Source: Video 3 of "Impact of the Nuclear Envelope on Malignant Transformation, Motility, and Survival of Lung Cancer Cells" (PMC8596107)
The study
The authors compare nuclear pore complexes (NPCs) in human non-cancer cells and in lung cancer cells of low and high metastatic potential, and test how small compounds that loosen the NPC permeability barrier ("barrier breakers") affect cancer cells.

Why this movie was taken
It is one of a set filming A549_3R cells, a highly metastatic line selected in mice from human A549 lung carcinoma, untreated or with different compounds. Here the medium contains 2% 1,4-cyclohexanediol (1,4-CHD), a chemically similar compound used as the negative control for the barrier breaker 1,2-trans-cyclohexanediol. Cells were seeded on a 2D collagen-based matrix, left at least 3 h to attach, and kept 10 min in medium with 1% epidermal growth factor and the compound before recording. Single greyscale transmitted-light view at 37 °C, no fluorescent marker; one frame every 10 min for 10 h (61 frames). No clock or scale bar is printed. The movie number comes from the file's caption; the frames carry no label.

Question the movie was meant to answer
How do the shape and movement of these cells behave over 10 h in 1,4-CHD?

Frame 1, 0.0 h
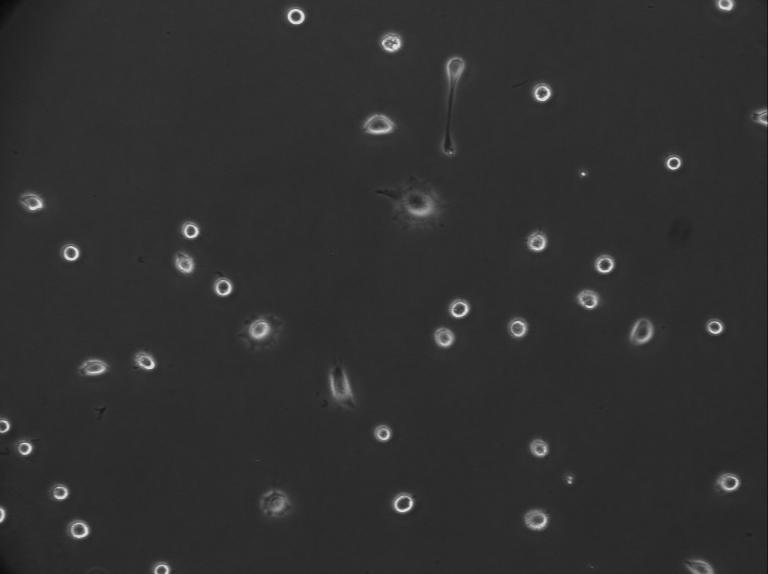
These are single A549_3R lung carcinoma cells attaching to collagen, where integrins grip the matrix and connect it to actin. Normally, actin polymerization pushes out a thin lamella, new adhesions anchor it, and myosin II pulls the cell body forward and releases the rear; EGF tends to promote this cycle. In the nuclear pores, FG-repeat nucleoporins form a permeability barrier that weak hydrophobic contacts help hold together. The 1,2-trans isomer loosens it (PMC6764801), whereas 1,4-CHD is the negative control, so the movie tests whether cells still spread and migrate in a similar diol that should spare the barrier. The pores themselves are not visible here.

At the start, the population is weakly spread. About four fifths of the cells are compact and tall, refracting light into bright rims. Recent seeding alone is a poor explanation, because most untreated cells in the companion movie are already flat in their first frame, while cells in another 2% control solute also start mostly compact. An early response to the added solute is likelier. A minority are further along: several cells are oval, a few have flattened with a ragged, thin fringe around a thick centre, and one is dome-shaped, perhaps with a broad front. One cell is stretched into two swollen ends joined by a long, thin process, so it is clearly polarized, but one frame cannot show whether it is migrating.

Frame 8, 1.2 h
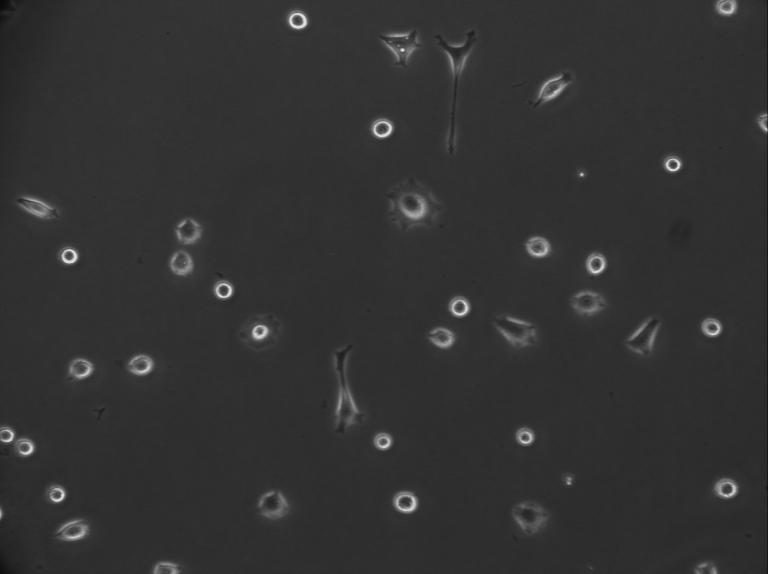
The population is moving from attachment into spreading and polarization, but unevenly. About half the cells stay round, while others flatten within tens of minutes and then break symmetry. One round cell pushes out a fringe on all sides by 0.7 h, then becomes fan-shaped; others become spindles, wedges or a three-cornered cell. Inward-curved edges between the corners suggest actomyosin tension between adhesions. The long two-ended cell has flattened its swollen end into a forked, advancing front, but its rear has hardly moved, so it is stretching rather than migrating.

Adhesion remains reversible. The dome-shaped cell rounded up by 0.2 h and stayed round, so its possible broad front was not stable. A ragged, flattened cell also contracted by 0.2 h, then began respreading around 1 h. Such early retraction could be a passing response to the new medium, EGF or solute load, or ordinary variability. 1,4-CHD does not prevent spreading here.

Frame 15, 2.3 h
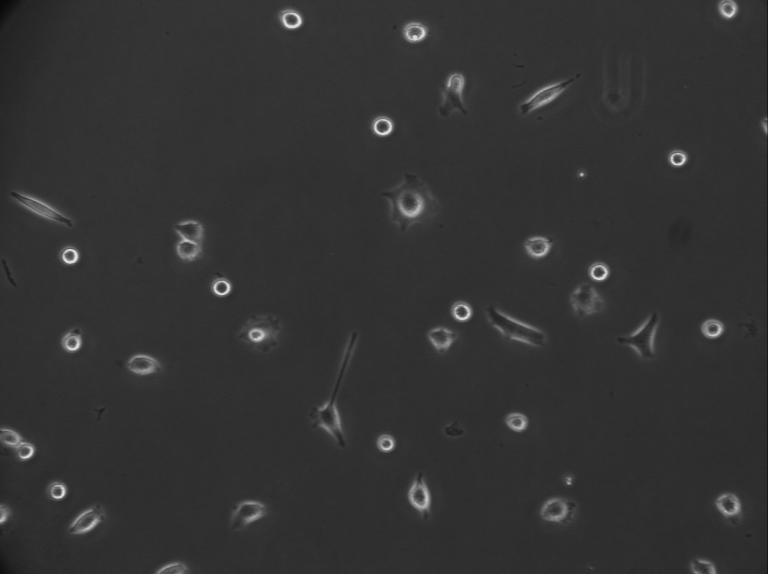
Polarization now leads to some displacement, but cells lose their polarity as readily as they build it. Spindles and a wedge have lengthened, and one round cell began flattening around 1.5 h, became three-cornered by about 2.0 h and is now drawn out with two pointed ends. Two fringed cells in the lower part of the field each move about one cell width in opposite directions, so EGF is not imposing a common heading.

The long two-ended cell did not sustain its forked front. From about 1.5 to 2.0 h its far tail was reeled in and it shortened to a compact spindle; the old front then withdrew while a new forked edge opened on the former tail side. This looks like polarity reversal, probably actomyosin contraction followed by protrusion at a new site. A spindle well below the star-shaped cell does the opposite: from about 1.3 h its body gathers at the lower end while a thin, still-anchored tail stretches behind, suggesting slow rear release.

The small three-cornered cell near the top collapsed to round by 2.0 h. About a dozen cells remain round, so 1,4-CHD permits shape change, though responses stay uneven.

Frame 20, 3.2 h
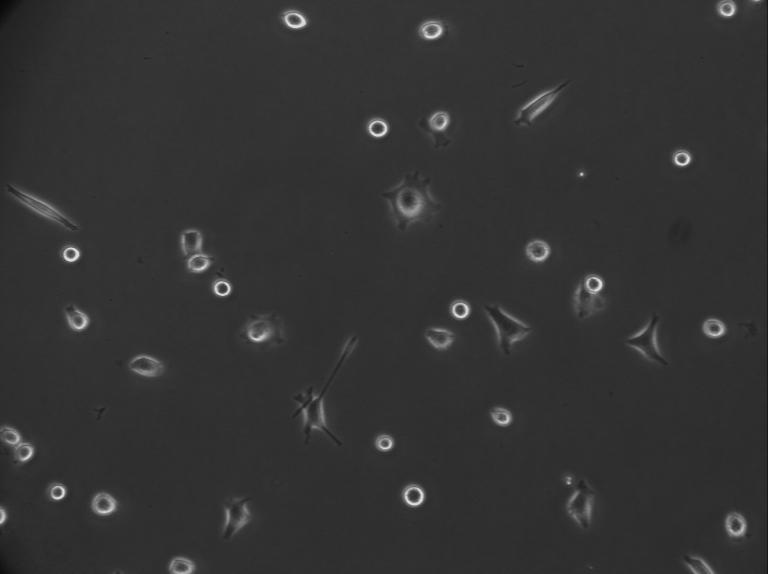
Polarity is still being built and dismantled cell by cell, with only a few cells turning it into travel. The clearest migrant, above the large star-shaped cell, advances about two body widths behind a thin leading fringe while its body draws in from the rear, so protrusion and rear retraction are coupled there. A fringed cell lower down becomes angular and shifts about one width. In the touching pair, both cells shift the same way without separating.

The long-tailed cell shows what happens without that coupling. Its tail tip stays anchored while the body sprouts several narrow arms, probably competing actin-driven protrusions, with little net movement. A spindle similarly adds a third corner by about 2.8 h.

Two spindle-like cells round up, one within 10 min and the other over about 20 min. Contractile loss of adhesion is likely; mitotic rounding is possible, but neither has divided. The star-shaped cell stays spread but unpolarized, so spreading alone does not produce migration in 1,4-CHD.

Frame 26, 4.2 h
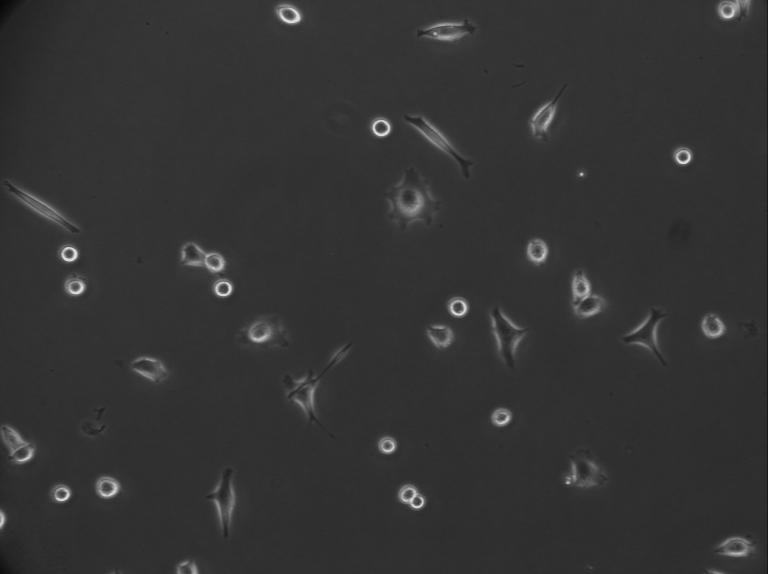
The population now combines continued shape cycling with its first visible division. The cell that was spread with pointed ends at 2.3 h and rounded within 10 min stays a smooth sphere until 3.8 h, pinches by 4.0 h and is two touching daughters by 4.2 h. This fits mitotic rounding, in which adherent cells give up adhesion and tighten their cortex before dividing (PMC7423972), followed by an actomyosin ring completing cytokinesis. So this round cell was not one that had failed to spread, and 1,4-CHD did not block its division. One daughter looks somewhat larger than the other from the start.

Elongation outpaces travel elsewhere. The former migrant above the star-shaped cell stretches from a compact body into a long spindle, mostly by 3.7 h, extending both ends rather than keeping a single front. An oval cell near the top also becomes a spindle. Further down, a flattened cell contracts by about 3.5 h, shifts roughly a body width, then reopens a ragged fringe.

Full spreading is not required for displacement: a compact cell on the left moves about one and a half body widths while nearly round, with a small, changing fringe at its edge, mostly on the leading side, probably gripping through short-lived adhesions. The long-tailed cell's tail tip still holds, while its body shifts slightly toward it.

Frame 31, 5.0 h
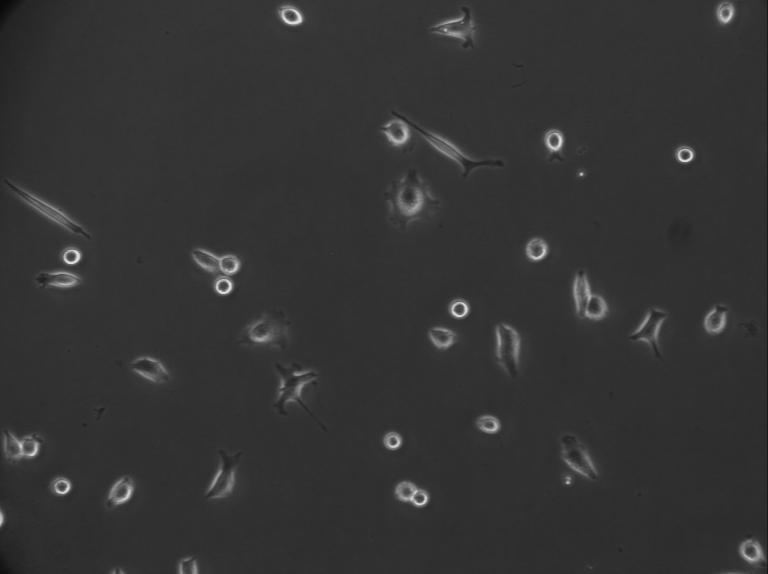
Cells keep switching between adhesive and contractile states, and release of anchored rears is abrupt while spreading takes longer. The multi-armed cell finally loses its long tail, anchored since about 1.3 h: the tip creeps inward from about 4.2 h, then snaps back toward the body between 4.7 and 4.8 h. Adhesions at that tip probably failed under myosin tension. A second, thinner tail on its lower side still holds. A tailed cell near the top right also reels in its tail and rounds by 4.5 h, then pushes out a small foot on the opposite side, perhaps the start of a new front.

Round cells are still a responsive reserve. The compact cell that moved on the left becomes a spindle by 4.7 h, and the round one beside the long spindle sprouts pointed protrusions from about 4.8 h as the two come close together. That spindle meanwhile lengthens one branch of its forked end.

Lower down, a spindle retracts its trailing end around 4.5 h and then broadens a forked leading edge, giving modest travel. The daughters remain together and largely round, and the star-shaped cell is unchanged.

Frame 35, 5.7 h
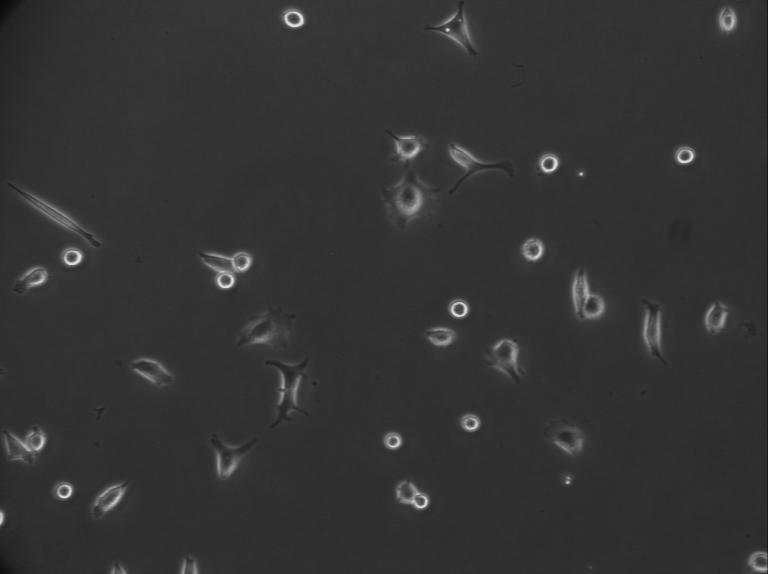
Rear release is now the main step that turns stretching into travel. The long spindle above the star-shaped cell slowly lengthens the lower branch of its forked front. Then, between 5.5 and 5.7 h, its opposite tail snaps back into the body, probably because myosin tension overcame the last rear adhesions. A three-cornered cell on the right loses its side corner in the same 10 min and becomes a spindle. The multi-armed cell's remaining thin lower tail also shortens to a spur in that interval, leaving a four-cornered body.

Near the bottom right, a spindle draws in its tapered rear and opens a broad fringe ahead, a clear front-rear cycle. The cell with the small foot shifts about one body width toward it but is round by 5.3 h, so the foot guided a short step without becoming a lasting front. On the left, a spindle contracts, then re-extends in a new direction. One daughter is becoming angular, suggesting it has begun to respread after division.

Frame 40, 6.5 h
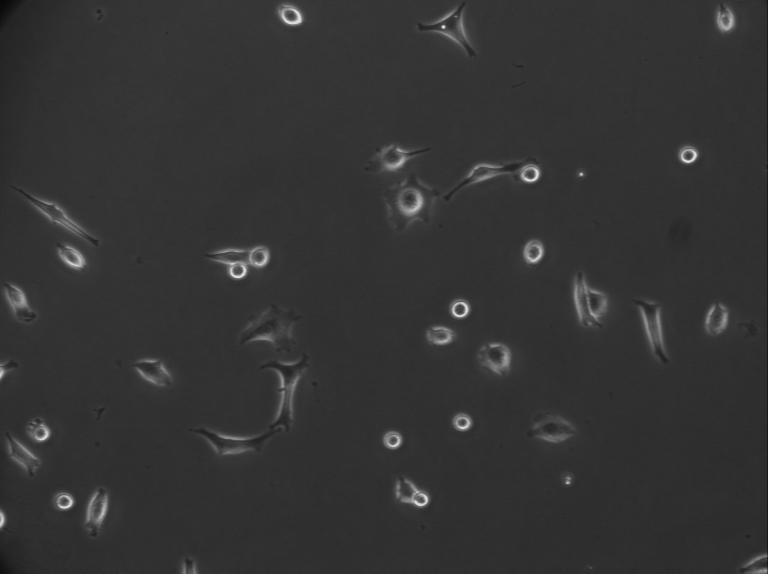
Several cells now reset their polarity by contracting and then respreading along a new axis. Near the left edge, one cell draws in its front, is nearly round by 6.0 h, then opens a foot at roughly a right angle to its old axis and elongates by 6.5 h. The spindle at lower left does much the same, rounding by 6.0 h and re-extending more upright. This probably reflects myosin-driven loss of old adhesions followed by actin protrusion at a new site.

The lower three-cornered cell reaches a new axis without rounding: its lower corner is gradually reeled in while its two arms lengthen, until one meets the multi-armed cell at about 6.2–6.3 h. The long spindle's front similarly reaches a round neighbour by about 6.2 h. Neither contact has provoked a clear recoil yet.

Late spreading continues in 1,4-CHD. A cell round since early on elongates from about 6.2 h, and the round partner of the right-hand pair flattens. One daughter is more angular while its sister stays round.

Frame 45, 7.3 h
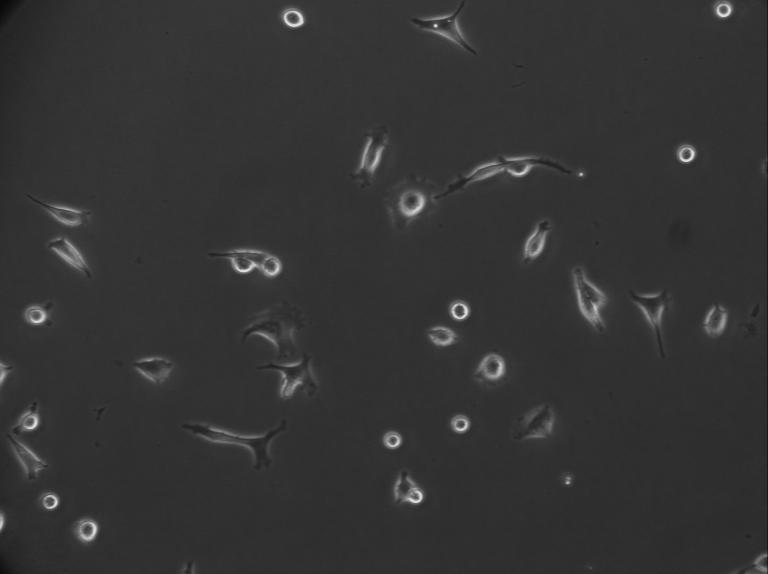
Cell contacts now have different outcomes. The multi-armed cell stays joined to the lower cell until 7.2 h, then pulls its long lower arm back within 10 min. Because its partner had already opened a downward branch by 6.8 h and does not recoil, adhesive failure under myosin tension seems likelier than mutual contact repulsion. The long spindle instead pushes its front well past its round neighbour, which becomes dome-shaped against its flank, so this contact does not stop protrusion.

New polarity remains fragile in 1,4-CHD. The left-edge cell loses its new axis and rounds by 6.7 h, sprouting only small protrusions by 7.3 h; the more upright lower-left spindle rounds mainly after 7.0 h. Above the star-shaped cell, another draws in its thin tail by 6.8 h, then elongates upright. A round cell right of centre becomes a spindle, while the star's fringe narrows, a first sign of weaker spreading. The round daughter has still not spread.

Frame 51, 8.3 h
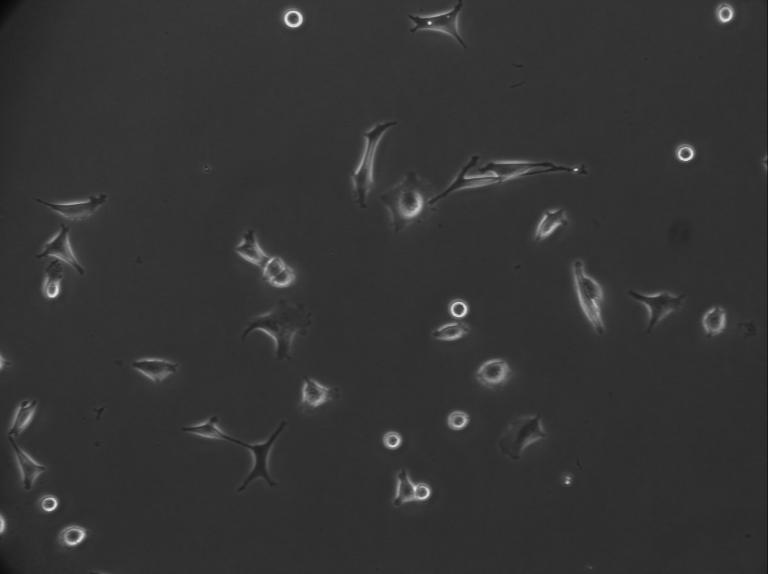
Released cells are rebuilding polarity, and one of them turns this into travel. The left-edge cell sprouts opposite ends by 7.7 h, becomes a spindle by 7.8–8.0 h, then draws in its lower rear and advances upward to its neighbour by 8.3 h. The multi-armed cell loses its side arm between 7.8 and 8.0 h, rounds, then puts out new small corners. A right-hand cell pulls in its long tail by 7.7 h with little travel.

The lower cell, formerly three-cornered, thins in the middle until a swollen left part and a flat, four-cornered right part share only a strand. It has been a single cell throughout and has not rounded or pinched as the dividing cell did, so opposing adhesions are probably pulling one cell apart.

The long spindle's dome-shaped neighbour flattens along it, so contact did not prevent spreading, and the spindle itself starts a narrow arm near its old rear. In the nearby cluster, a spindle releases its long arm by 7.5 h and its body withdraws onto a round cell. The two-lobed body there is best read as these two touching cells: three cells entered the cluster and three remain. The star-shaped cell grows corners, so its narrowing was probably reshaping rather than detachment.

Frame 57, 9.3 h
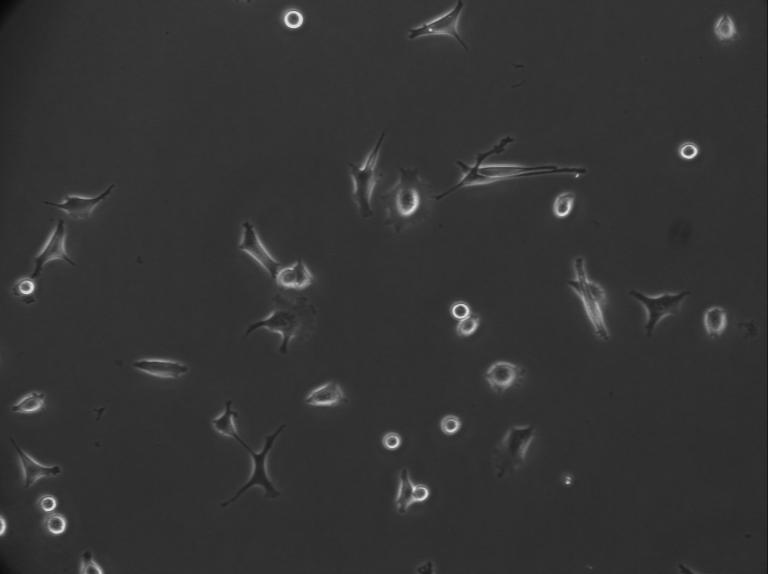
Protrusion and adhesion loss keep remodelling single cells in 1,4-CHD, still without a shared direction. In the strand-linked cell, the left part gives up its outer tip by about 8.8 h, swings its body toward the strand and extends an upward arm, while the four-cornered part keeps its place and lengthens its lower arm. The two ends thus act as separate centres of protrusion although they came from one cell. The strand persists, and without a nuclear marker it is unclear whether each part holds a nucleus.

At the left, a small compact cell meets its three-cornered neighbour, briefly spreads a fringe beneath it, then rounds by 9.2–9.3 h; probably its new adhesions failed to mature. The long spindle steadily extends the narrow arm near its old rear, away from the axis it shares with its neighbour, so alignment does not fix its polarity.

In the cluster, the two touching cells stay together and their outline becomes broad and angular as they flatten. Near the bottom left, a round cell moves about a body width to another, again displacing with little spreading, while the top-right round cell begins to grow a pointed end and flatten.

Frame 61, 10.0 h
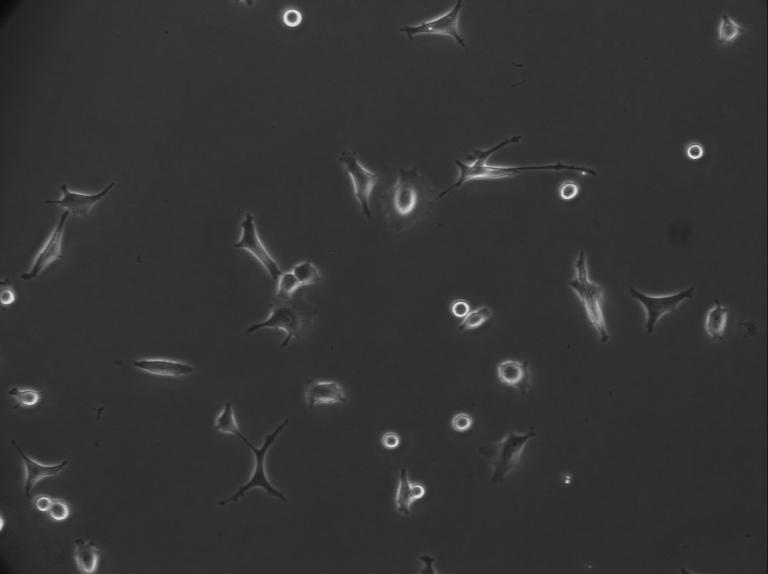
The cells end the 10 h still cycling between protrusion and release. The upright cell beside the oval-bodied, broadly fringed one draws in its long upper tail between 9.5 and 9.7 h, then opens a forked end on a new axis by 10.0 h, without rounding. In the long spindle and its neighbour, a thick stretch of cell body withdraws toward the shared end, leaving a thin process still anchored at its tip, probably contraction ahead of rear release.

At the left, the small compact cell leaves its three-cornered neighbour and moves about a body width, still little spread; the neighbour loses its side corner and becomes a spindle. An oval cell near the centre also becomes a spindle, while its touching partner stays round.

The cluster's two lobes now show a clear boundary, as expected for two separate cells that came into contact. The strand-linked cell has still not severed. Overall, 1,4-CHD permits spreading, repolarization and division, and fewer than a third of separately outlined cells are still round, against about four fifths at the start. Net travel is mostly modest and still without a common heading.

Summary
These A549_3R cells move by coupling three processes: actin-driven protrusion, integrin adhesion to collagen, and myosin-driven contraction that releases the rear. The molecules themselves are unseen and are inferred from shape. At 0.0 h about four fifths of cells were compact and weakly spread. By 1.2 h about half had begun flattening into fans, spindles and cornered cells, and by 2.3–3.2 h a few were travelling one or two body widths. From then on, cells kept building and losing polarity. One spread cell rounded at 2.3–2.5 h and divided at 3.8–4.2 h. Tails and arms often released within 10 min, as at 4.7–4.8 h and 5.5–5.7 h, while new fronts took longer to form. From 6 to 10 h, cells contracted and re-extended on new axes, sometimes without rounding. Contacts neither consistently stopped protrusion nor set a common direction. At 10.0 h many cells were elongated or multi-cornered, but roughly ten remained round.

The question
The movie answers the question for shape and movement. In 1,4-CHD, cells spread, elongate, branch, round up and repolarize throughout, with strong differences between neighbours (0.0, 3.2, 5.7, 7.3 and 10.0 h). Movement is mostly modest and without a shared direction: the median shift is about a quarter of a round cell's diameter per hour, although some cells advance further (2.3–3.2 h, 5.7 h, 7.8–8.3 h). The companion movies give context. Untreated cells shift by a similar amount, but only about a tenth are round even in their first frame. In the 1,2-trans isomer, over nine tenths become round and hardly move. So 1,4-CHD seems to leave motility largely intact but goes with a rounder start, shared by another 2% control solute, and slower spreading. This is one movie per condition, and tracking loses touching and fast cells. It says nothing directly about the nuclear pore barrier, which has no marker here.

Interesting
1. The two daughters behave differently. One is angular by about 6.5 h and elongated by 10.0 h, while its sister, which looks somewhat smaller from the start, stays round beside it. This could mean unequal inheritance of volume, adhesion or cytoskeletal components, or damage in one daughter. The difference is clear, but it is one division. Track many sister pairs with paxillin, actin and viability markers.

2. One cell is drawn out until two parts are joined only by a strand, from 8.3 to 10.0 h, and each part changes shape separately. It was a single three-cornered cell until about 7 h and did not round or pinch. I favour one cell being pulled apart by opposing adhesions, with moderate confidence; one part could lack a nucleus, or the cell could have been binucleate. Nuclear and membrane labels would decide.

3. Some nearly round cells shift about a body width or more (by 4.2, 9.3 and 10.0 h). Passive drift is unlikely, because nearby debris and round neighbours stay still, and at least the first carries a small, changing fringe, mostly ahead of it. They may use short-lived adhesions or contractile, amoeboid-like movement. Confidence is low to moderate. Adhesion imaging and myosin inhibition would test this.

